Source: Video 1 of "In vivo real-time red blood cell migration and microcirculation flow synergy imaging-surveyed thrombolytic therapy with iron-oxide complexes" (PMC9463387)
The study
The authors make a clot in a leg vessel of living, anaesthetised ICR mice by wrapping it with filter paper soaked in ferric chloride, and use two label-free optical methods to follow red blood cells and blood flow during clot formation and during treatment with clot-dissolving drugs.

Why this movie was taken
It is the starting point of the clot-formation series, filmed after removal of the epidermis and before ferric chloride; no drug is given. It is a single view by capillary microscopy. There is no dye or fluorescent marker: 420 nm light is used, crossed polarizers reduce surface reflection, and contrast comes from light absorption by red blood cells, so blood appears dark. The camera records 60 frames per second at 11x magnification; the playback speed of this file is not stated, and no clock or scale bar is visible.

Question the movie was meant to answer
What does the blood in these vessels do before ferric chloride is applied, and can red cell movement be followed?

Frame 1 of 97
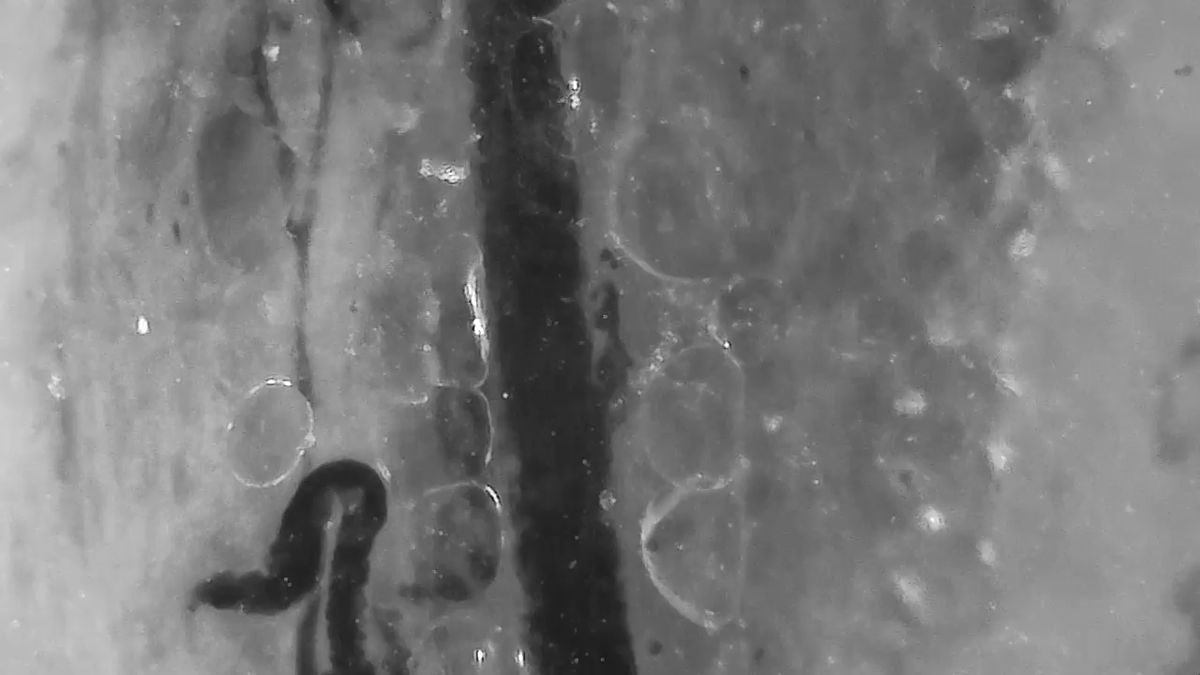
This is the small-vessel bed of a living mouse leg, exposed by removing the epidermis and not yet injured with ferric chloride. Haemoglobin absorbs very strongly near 420 nm, so red cells themselves mark the blood. A broad, straight vessel carries a dense red cell column through the tissue; a narrower vessel makes a hairpin bend beside it, and thread-like vessels, probably capillaries or small venules, join above that bend. The rounded, bright-rimmed bodies flanking the trunk are probably adipocytes, which commonly line vessels in this tissue. Shape alone does not tell me whether the trunk is an artery or a vein.

Normally, pressure drives red cells through such vessels while intact endothelium keeps platelets and coagulation quiet. Ferric chloride will later injure the vessel and provoke a platelet- and fibrin-rich clot; this recording sets the baseline.

For now the trunk and the hairpin are well filled, evenly dark across their width, with smooth edges and no obvious pale plug or abrupt narrowing. The small dark patches just outside the trunk could be a side branch or red cells leaked during preparation. A filled lumen shows that blood is present, not that it is flowing; that needs the following frames.

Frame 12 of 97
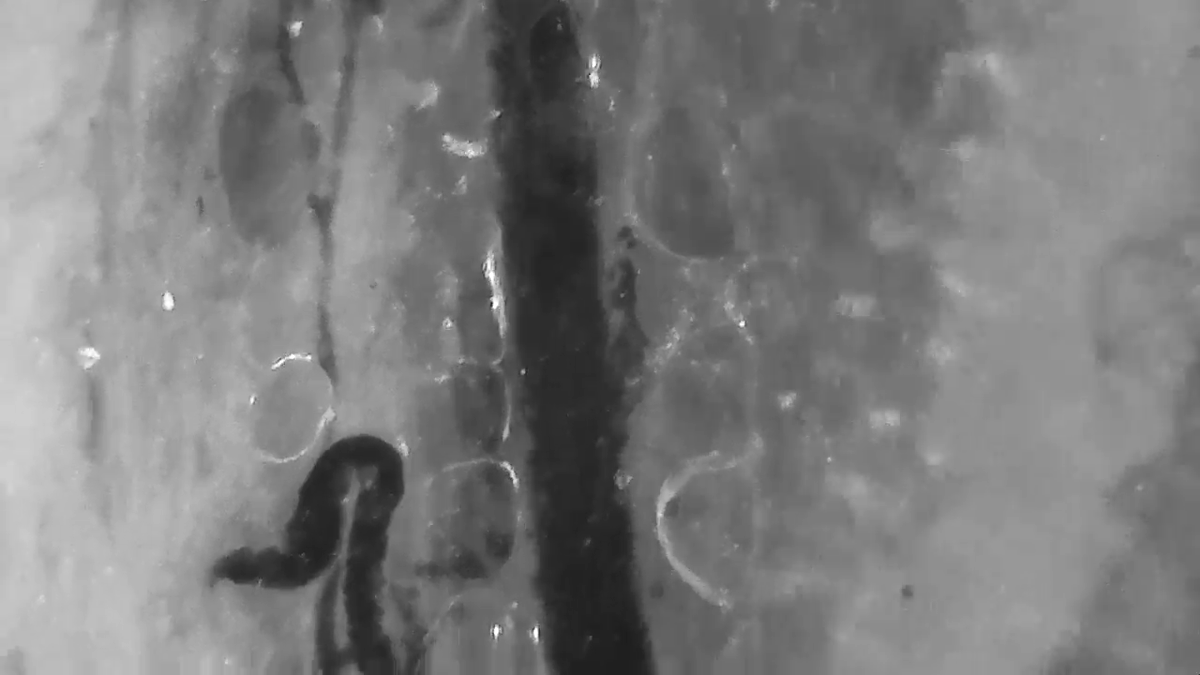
Blood is already flowing in the trunk, and it shows at the vessel's margins. There, faint pale and dark irregularities, probably uneven red cell packing, creep along both edges by about a twelfth of a trunk width per frame. They run opposite to the direction the hairpin's bend points, while the tissue beside them shows no such shift. The trunk's core is too dense with overlapping red cells to reveal any pattern, and no single cell can be followed.

The vessel bed itself hardly moves until about frame 9, then slides obliquely by about a quarter of a trunk width, all in one direction and with no return. Trunk, hairpin and neighbouring probable adipocytes shift together, so this is displacement of the tissue; a twitch, slow slippage or repositioning could cause it.

Beyond the trunk, small dark bodies, probably spilled red cells, drift about one and a half trunk widths between frames 3 and 9, opposite to the trunk's blood. They float over the tissue, so two separate fluids are moving here. Neither vessel visibly narrows or develops a pale plug, so there is no sign of spasm or clotting.

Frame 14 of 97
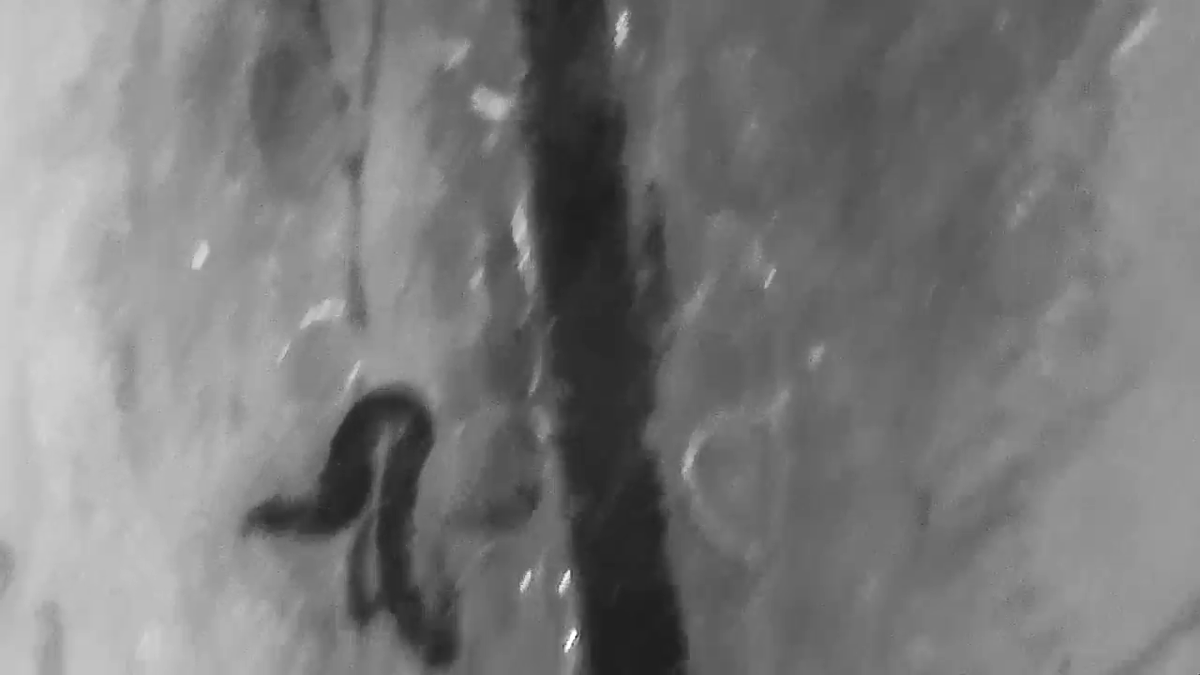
The whole vessel bed jerks obliquely, at roughly 35 to 40 degrees to the trunk's axis, carried by the tissue rather than by blood flow. It continues the slide already under way: a small step first, then a jump of about half a trunk width within a single frame, fast enough to smear bright surface points into slanted streaks. Tissue on the far side of the trunk streaks more, and the pale area there now draws away from the trunk, so the overlying layers probably shear against the bed. A leg twitch, an abrupt breath or a shift of the animal or stage could do this; one jump cannot separate them.

The trunk and hairpin stay filled, so this passive displacement brings no visible constriction or clotting. The jump exposes more of the hairpin's descending limb, which curves outward beside a thinner parallel vessel that may join it. The adipocyte rims fade through motion blur, not cell loss, and the same blur hides the red cell movement seen at the trunk's margins before.

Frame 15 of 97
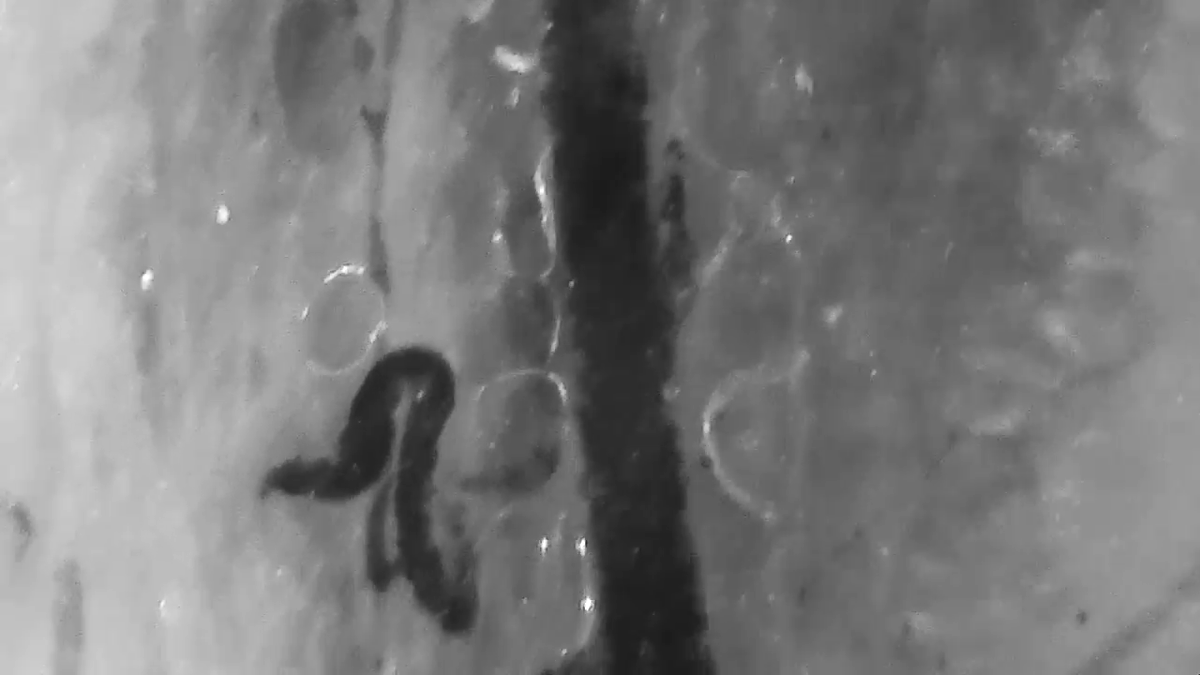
The tissue carries the vessel bed further along the same slanted path by a step almost as large as the last, more than two fifths of a trunk width, so the pull has not yet spent itself. The trunk, hairpin and neighbouring probable adipocytes keep almost the same spacing, so this step is mostly a shared shift. The adipocytes show thin, unbroken rims again, confirming that motion blur hid them. A muscle twitch, a breath or repositioning would all fit.

The trunk and hairpin keep their calibre and dark filling, so the jerk has not visibly emptied, pinched or plugged them. The thinner vessel beside the hairpin now appears to meet it both near the elbow and lower on the descending limb, which suggests a small parallel channel, though vessels crossing at different depths could look alike. A dark offshoot newly in view at the trunk's lower margin is probably a side branch. The blood pattern at the trunk's hairpin-side margin seems to have moved on along the vessel, but the other margin does not confirm it in this single step.

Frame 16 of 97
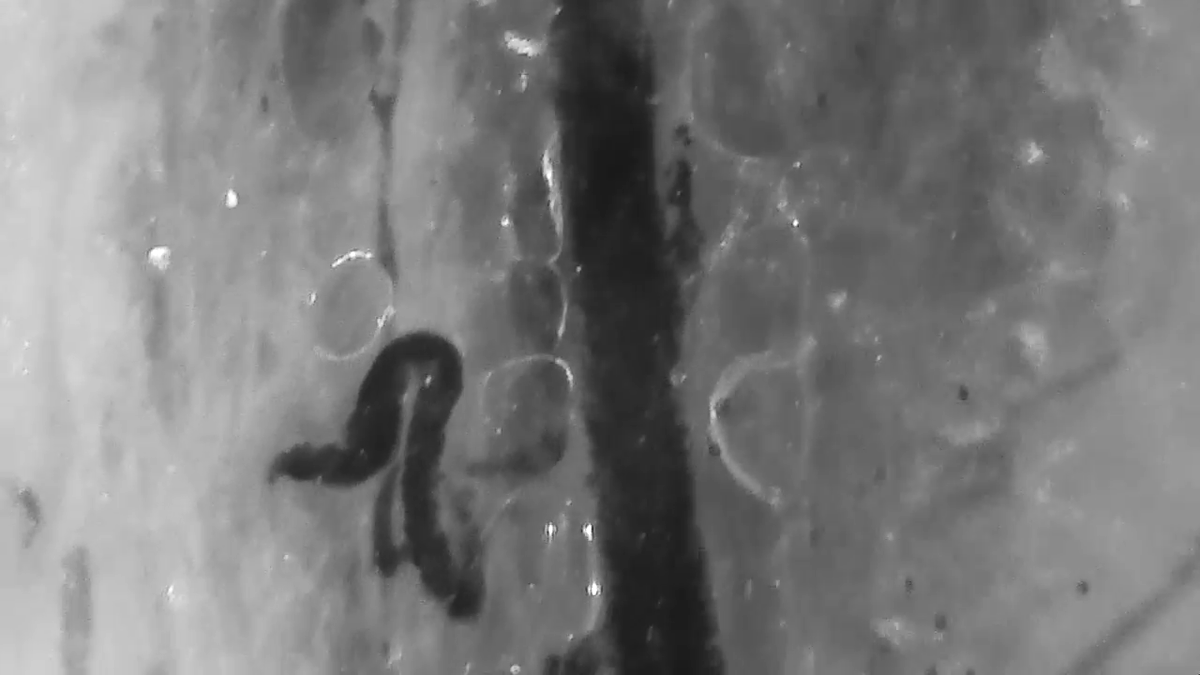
The tissue's pull is now dying away: the vessel bed advances along the same slanted path, but by only about a third of its last step, and it does not reverse. The trunk, hairpin and nearby adipocytes again advance together, while the pale area on the far side of the trunk moves toward it, in keeping with a layer or fluid film only loosely coupled to the vessels.

The sharper view strengthens the case for a small parallel channel: the thin vessel meets the hairpin at the elbow and again lower on the descending limb. Beyond that, the limb seems to hook around and continue as a fainter segment, probably dipping deeper. A dark crescent hugging the neighbouring adipocyte could be a capillary; in fat generally, adipocytes lie close to capillaries.

Blood in the trunk keeps moving meanwhile. Once the tissue shift is discounted, the packing pattern at both margins has advanced about a tenth of a trunk width, in the same direction as at the start. Both main vessels keep their filling, with no visible clot; the hairpin shows no trackable pattern.

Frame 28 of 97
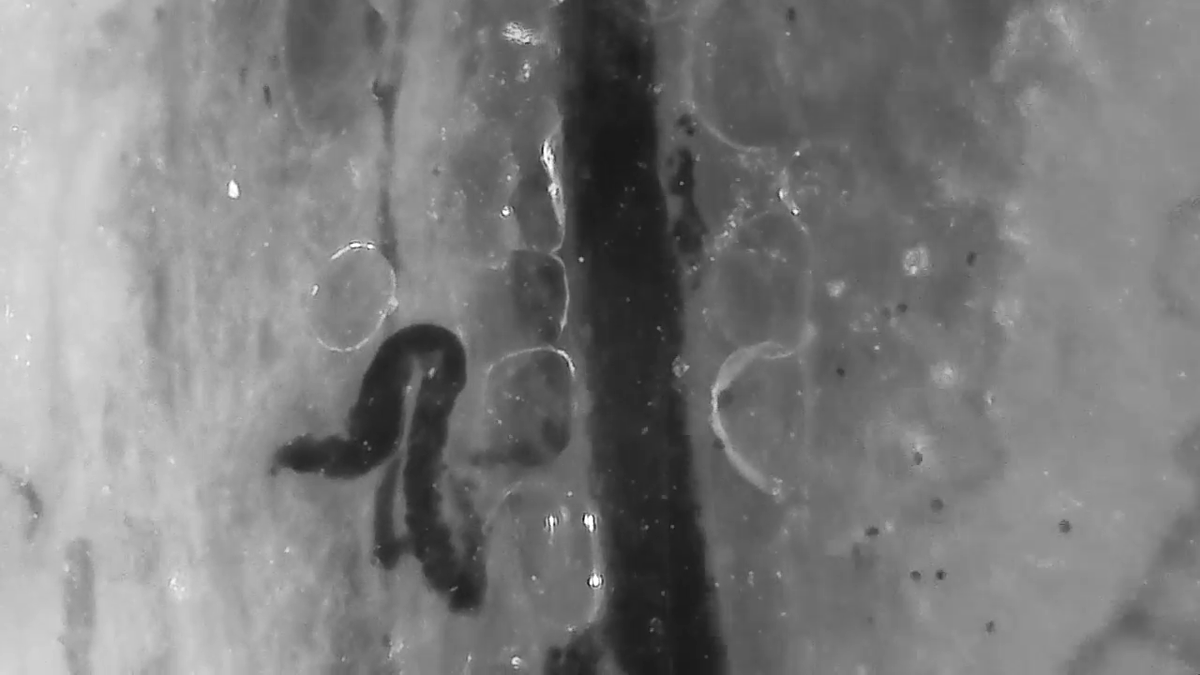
With the vessel bed nearly at rest, two fluids can be seen moving in opposite directions. Inside the trunk, pale gaps and dark notches at both margins, probably uneven red cell packing, advance by roughly 0.12 to 0.17 of a trunk width at most fresh images, against the direction the hairpin's bend points. This is circulation: it is confined to the vessel, and the tissue beside it is fixed.

Outside the trunk, a loose group of small dark bodies drifts the other way. Their uniform size and strong absorption suggest single red cells. They follow no visible vessel, so they are probably cells spilled when the epidermis was removed, floating in surface fluid; other absorbing particles remain possible. Those nearer the trunk travel about twice as far as the outermost one I can follow, which fits a sheared fluid film.

The pale area meanwhile slides toward the trunk, across the cells' path, so it probably belongs to another layer. The dark clumps just beside the trunk stay with the tissue, as adherent blood or a small vessel would. Trunk and hairpin keep their calibre and filling, with no visible clot; the hairpin shows no moving pattern.

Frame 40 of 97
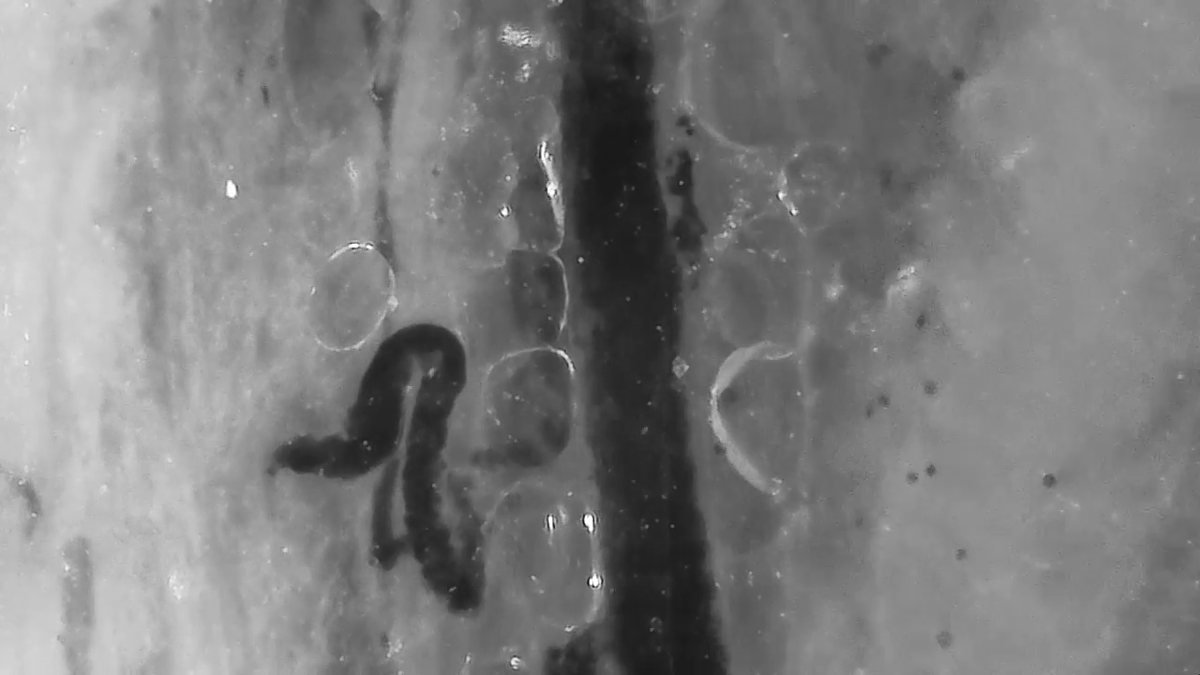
Blood keeps flowing along the trunk while the probable spilled red cells drift the opposite way over an almost still vessel bed, strengthening the case that these cells are outside the circulation. The trunk's marginal packing pattern mostly moves on by about 0.15 to 0.2 of a trunk width at each fresh image; its core stays uniformly dark. The hairpin's lumpy outline does not move at all, so flow there is either absent or hidden.

A side-by-side pair of loose cells travels about twice as far along the trunk as the outermost cell and ends up slightly tilted, as shear would do. Runs of stored frames repeat, so the apparent pauses and leaps are not real and no absolute speed can be read.

The cells' path now also bends toward the trunk, the way the pale layer is spreading. That layer hides bright tissue texture yet leaves the cells visible, so they probably float in or above it. If these are red cells, about 6 µm across in mice, the trunk is roughly 50 to 70 µm wide and the rounded bodies beside it are adipocyte-sized. Both main vessels stay filled, without visible clot.

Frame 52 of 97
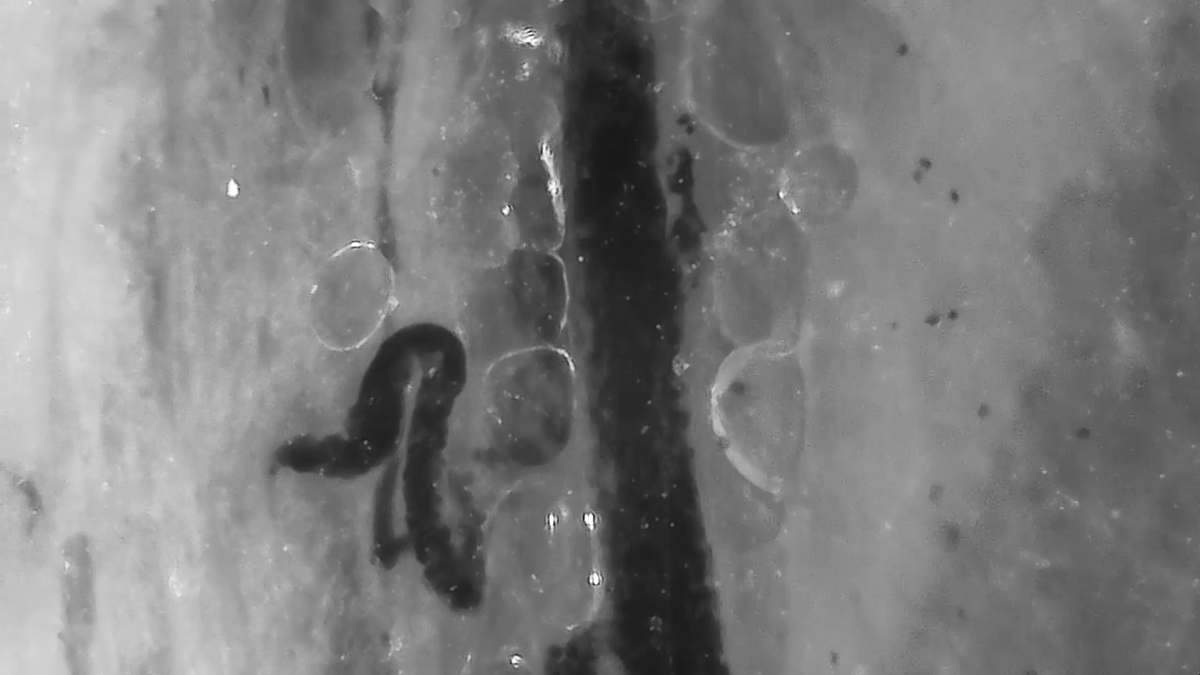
Trunk blood becomes easiest to follow here: a paler gap in the red cells along the hairpin-side margin slides more than two fifths of a trunk width between frames 48 and 52, still opposite to the surface fluid. Notches on the far margin travel the same way. A gap that moves along a fixed vessel edge reports flowing, unevenly packed blood; it cannot be a fixed wall feature.

The spilled cells keep floating along the outside of the trunk while the vessel bed stays almost still. The side-by-side pair now travels about three times as far as the outermost cell. A probable red cell just ahead, at nearly the same distance from the trunk, goes farther still, so distance from the trunk alone does not set the speed; depth or film thickness probably matters too.

The cells' sideways drift has reversed and now points slightly away from the trunk, while the pale layer's far edge sweeps toward it. They therefore probably do not travel with this layer, which may be a shifting fluid interface. Adipocyte outlines beyond the trunk emerge quickly, probably an optical change in the overlying film. The vessels remain filled, with no visible clot.

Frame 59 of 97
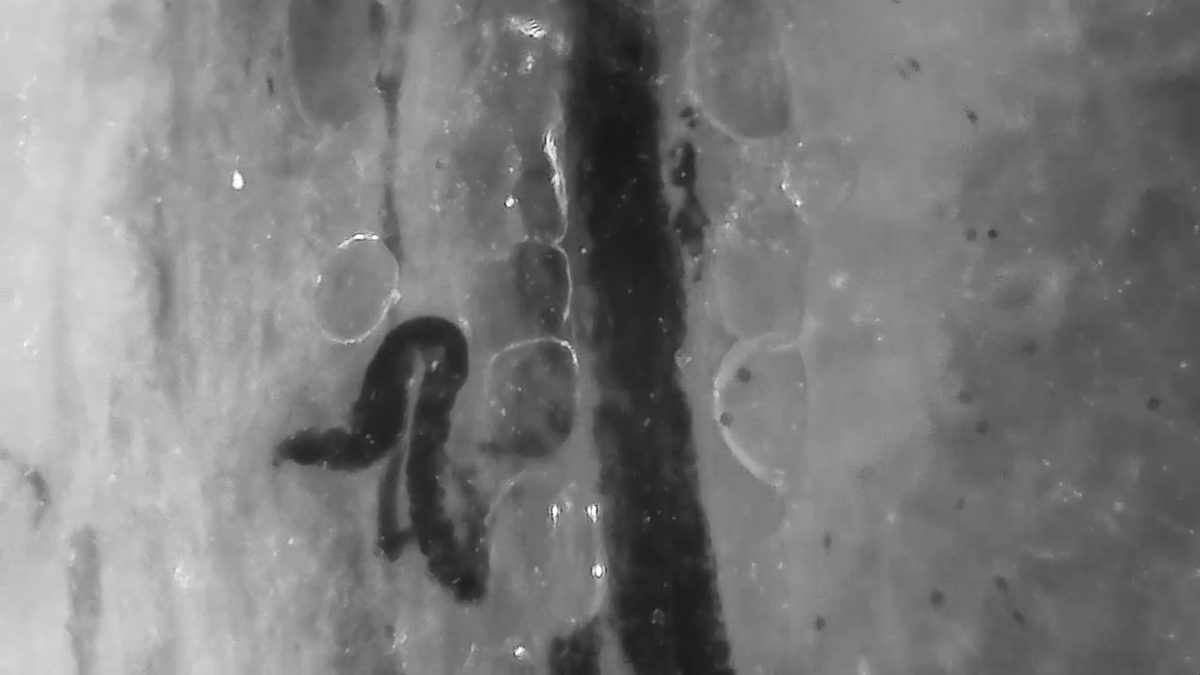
The surface fluid surges along the trunk and fans outward, carrying the probable spilled red cells with it, while the trunk's own blood runs the other way. The packing pattern at the trunk's margins advances roughly 0.4 to 0.7 of a trunk width over this stretch, more on the hairpin side. These opposite movements separate circulation from the film on top of it.

The loose cells creep at first, then smear into short streaks while the trunk and hairpin are still sharp and almost in place; the bed makes only a small step in the same direction just afterwards. That order argues against tissue displacement alone moving the cells. A tug that squeezes the film could drive both.

The side-by-side pair travels about three times as far along the trunk as the outermost cell, which instead moves mostly outward. This suggests turning or spreading flow, not simple shear. The pair has also reached the darker region beyond the pale layer's advancing edge and remains visible, so the cells are not confined to that layer. Nearby adipocyte outlines fade, probably optically.

Both main vessels remain filled, without visible clot; the hairpin again shows no moving pattern.

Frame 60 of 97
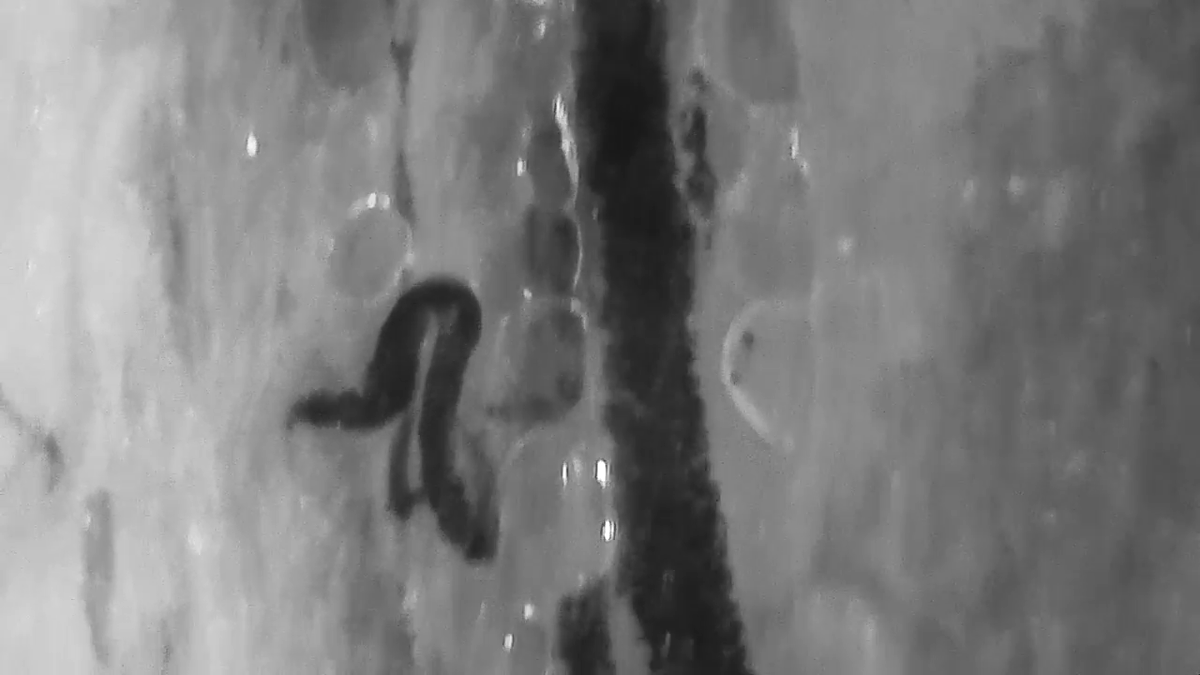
The tissue now makes a larger jump, which the fluid surge in the last note preceded. Trunk, hairpin and adipocytes move together by about two fifths of a trunk width, mostly along the trunk and slightly sideways. It goes in broadly the same direction as the earlier slanted jerk, and the bed never came back in between. A breathing cycle should return the tissue, so a one-way slip, repeated tugging or repositioning of the animal or stage fits at least as well.

Two probable red cells lying over an adipocyte beside the trunk stay close to its rim while both move. The fluid there is therefore being carried largely with the tissue, or these cells rest on it. Most of the other loose cells are lost in motion blur, so I cannot say whether they keep pace.

The shift brings in more of the dark segment at the trunk's lower margin, which runs alongside with a pale gap between them; it could be a branch joining out of view or a separate vessel. Trunk and hairpin stay filled, with no visible clot. Even through the blur, the trunk's marginal pattern appears to advance against the tissue's movement, as blood flow would.

